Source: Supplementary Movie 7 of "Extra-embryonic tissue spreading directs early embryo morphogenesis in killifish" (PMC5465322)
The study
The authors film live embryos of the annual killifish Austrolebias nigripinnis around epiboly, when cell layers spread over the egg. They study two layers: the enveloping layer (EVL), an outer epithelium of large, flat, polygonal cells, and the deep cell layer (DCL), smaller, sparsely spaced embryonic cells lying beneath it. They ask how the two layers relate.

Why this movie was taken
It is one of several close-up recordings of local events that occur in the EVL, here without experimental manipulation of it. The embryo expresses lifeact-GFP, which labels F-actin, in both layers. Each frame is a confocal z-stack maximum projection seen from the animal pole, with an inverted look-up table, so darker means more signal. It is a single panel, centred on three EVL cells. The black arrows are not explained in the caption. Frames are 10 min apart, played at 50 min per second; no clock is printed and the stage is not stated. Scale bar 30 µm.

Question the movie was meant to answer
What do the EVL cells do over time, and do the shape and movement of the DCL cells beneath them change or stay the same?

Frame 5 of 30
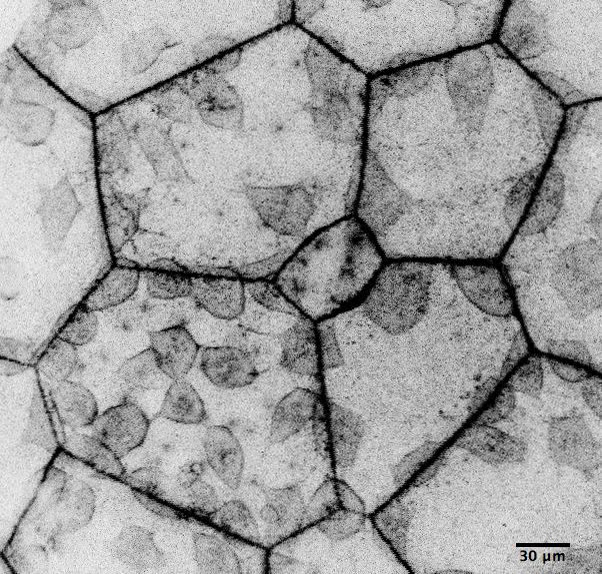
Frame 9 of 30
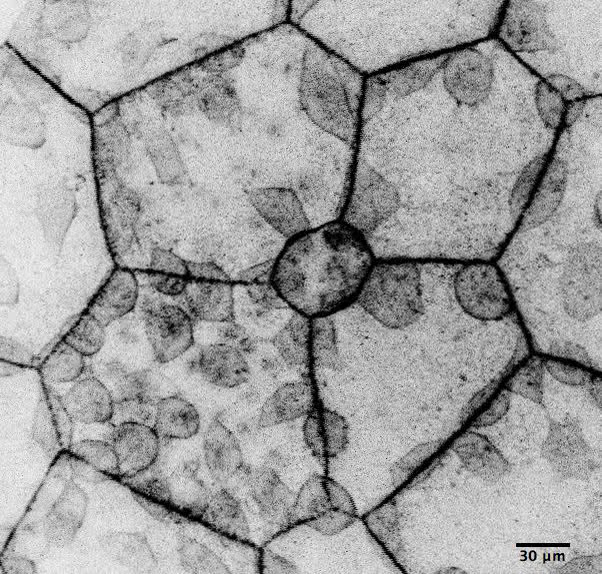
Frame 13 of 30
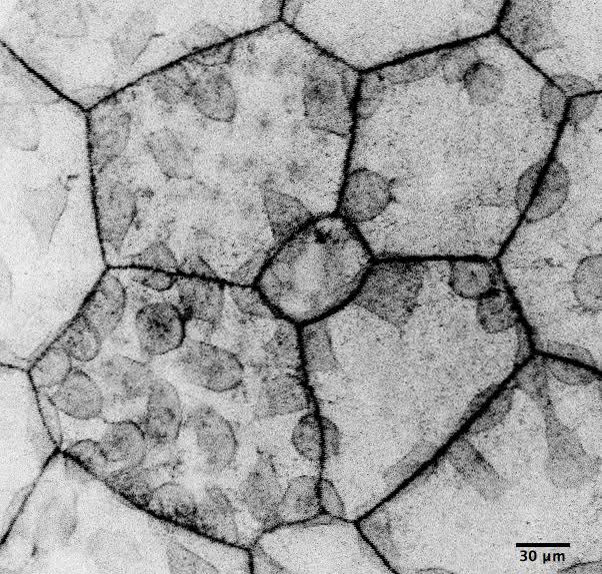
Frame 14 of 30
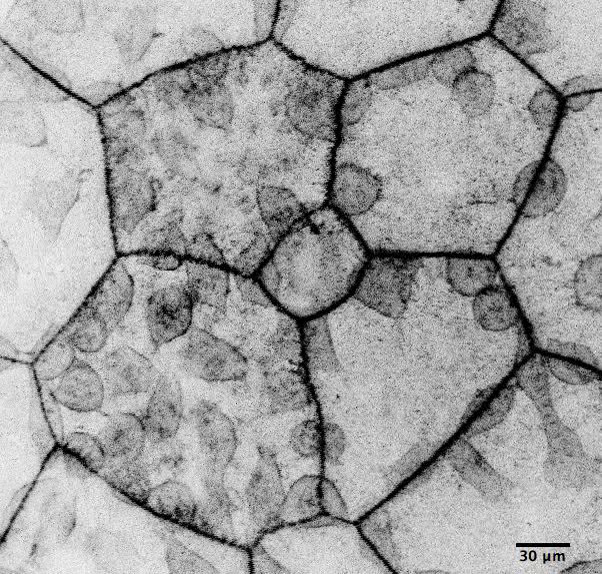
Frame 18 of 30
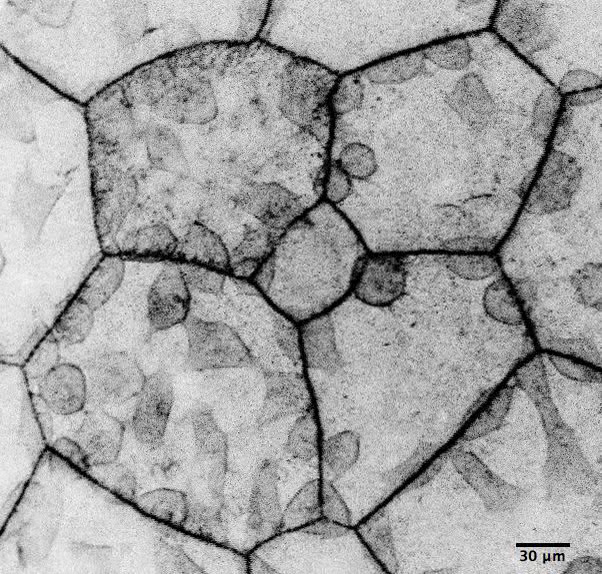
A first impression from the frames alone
Three mutually adjacent EVL cells contract and recover in turn. Seen: the small cell rounds (peak about frame 8), the crowded cell shrinks (peak about frame 12) and the large cell contracts (peak about frame 15-16). Each shows raised surface F-actin and then recovers, and no junction is lost. Inference: contractility may be relayed from cell to cell through tension, a diffusible signal or calcium, rather than arising independently. Single apical pulses are known in other epithelia, but a slow serial pulse of about 40 min per step in very large covering cells is not explained by the background. One sequence of three cells cannot exclude chance.

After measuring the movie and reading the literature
Neighbouring egg-covering cells squeeze during failed divisions
Three touching cells of one killifish embryo's outer layer contract and recover one after another; the authors call these failed cell divisions, and a small test in a second embryo gave no sign that contractions pass between neighbours.

What cannot be tested comes first: these movies carry no chromatin, myosin or calcium marker and nothing was perturbed, so neither mitosis nor the absence of coupling is proved by my measurements.

What is seen: 3 of 3 touching cells of the enveloping layer contract and recover, with area minima at frame 8 (-18%), frame 11 (-14%) and frame 16 (-29%), 30 and 50 min apart. Lifeact signal rises with each contraction and later falls, although deep cells contribute to it. Two other cells touching the small one keep expanding in the same frames (0 of 2 pulse), which speaks against drift or focus.

The proposed relay is not supported. The source paper says these cells contract during physiological failed cytokinesis. The images fit: star-like actin patches precede contraction by eye in 2 of 3 cells, border spikes come and go, and no new border appears in any of the three.

Movie 1, another field at whole-embryo scale, allowed a wider test using the authors' outlines. Fifteen candidate cells contract with a signal rise; many others do not. Across 16 neighbouring pairs the mean time difference was 15.2 frames against 13.7 for shuffled times (p=0.75); 4 pairs fell within 5 frames against 4.1 expected. Two other thresholds gave p=0.84 and p=0.51. A planted wave was detected (4.5 against 13.7), so a strong relay would show. A weak one might not: candidates came from thresholds, some may be false, and this is one embryo.

In Movie 1, 3 of 3 spotted cells noticed by eye contracted later; two were neighbours, with spots at frames 16 and 17 and area minima at 23 and 25. If spots are mitotic nuclei, which is inference, order is set before contraction. Evidence against a firm rule: in Movie 10 two spotted cells contract soon afterwards, but a large one shows spots twice without a contraction I could see. Automatic spot detection flagged 13 of 15 pulsing and also 11 of 28 non-pulsing cells and mistimed known cases; texture in a control cell rose without contraction. A better detector gave no output.

Movie 8 is the same recording, shifted, so it adds no replicate.

The nearest paper is the source itself, then zebrafish rab25 mutants (PMC8034978). What remains new is only the measured stagger in three cells. Staggered failed divisions are the simplest reading; a chromatin marker at 1 min intervals would settle it.

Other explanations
1. Relay by tension, calcium or diffusible signal, about 8%. For: 3 adjacent cells in sequence. Against: 0 of 2 other outlined neighbours of the small cell pulse; Movie 1 neighbour pairs are no closer in time than shuffled. Not excluded: a weak, conditional or early relay acting on mitotic entry.
2. Shared cell-cycle timing among neighbours (lineage or mitotic wave), about 25% as a local contributor, compatible with the main explanation. For: 2 adjacent Movie 1 cells show spots one frame apart. Against: only 4 of 16 neighbour pairs fall within 5 frames, null 4.1.
3. Apical pulse without mitosis, about 7%. For: no marker proves mitosis, and spots are not always followed by contraction. Against: one pulse per cell here; authors name failed cytokinesis.
4. Passive compression, under 3%. Against: border spikes lie in the contracting cell.
5. Drift or focus, under 2%. Against: single-cell dips while neighbours in the same frames expand.

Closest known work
Nearest: PMC5465322 (source, passages opened): same three cells, mechanism named. Left over: contraction sizes and the 30 and 50 min stagger, a detail of 3 cells.
PMC8034978 (passages opened): zebrafish rab25 mutant EVL; multinucleate cells keep entering mitosis and fail cytokinesis. Differs: mutant, other species, no serial order in the passages read.
PMC6842169 (passages opened): annual killifish EVL cells large and described as non-dividing, at later stages; no contractions in the passages read.
PMC4905281: search abstract only; excitable Rho/F-actin waves within oocytes and embryos.
No paper on serial EVL contractions came up in the searches, which cover open papers' titles and abstracts only.

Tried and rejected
Blob counts for actin stars in the main movie: dominated by DCL cells and noise. Automatic spot flashes in Movie 1: 13 of 15 pulsing but 11 of 28 non-pulsing cells flagged, wrong frames for two cells seen by eye. A second version returned no output, so that test is missing. Texture in fixed windows: not clearly ahead of contraction, and one control rose without contracting. Movie 8 as replicate: rejected, it matches the main movie within 0-2 frames, correlation up to 0.94.

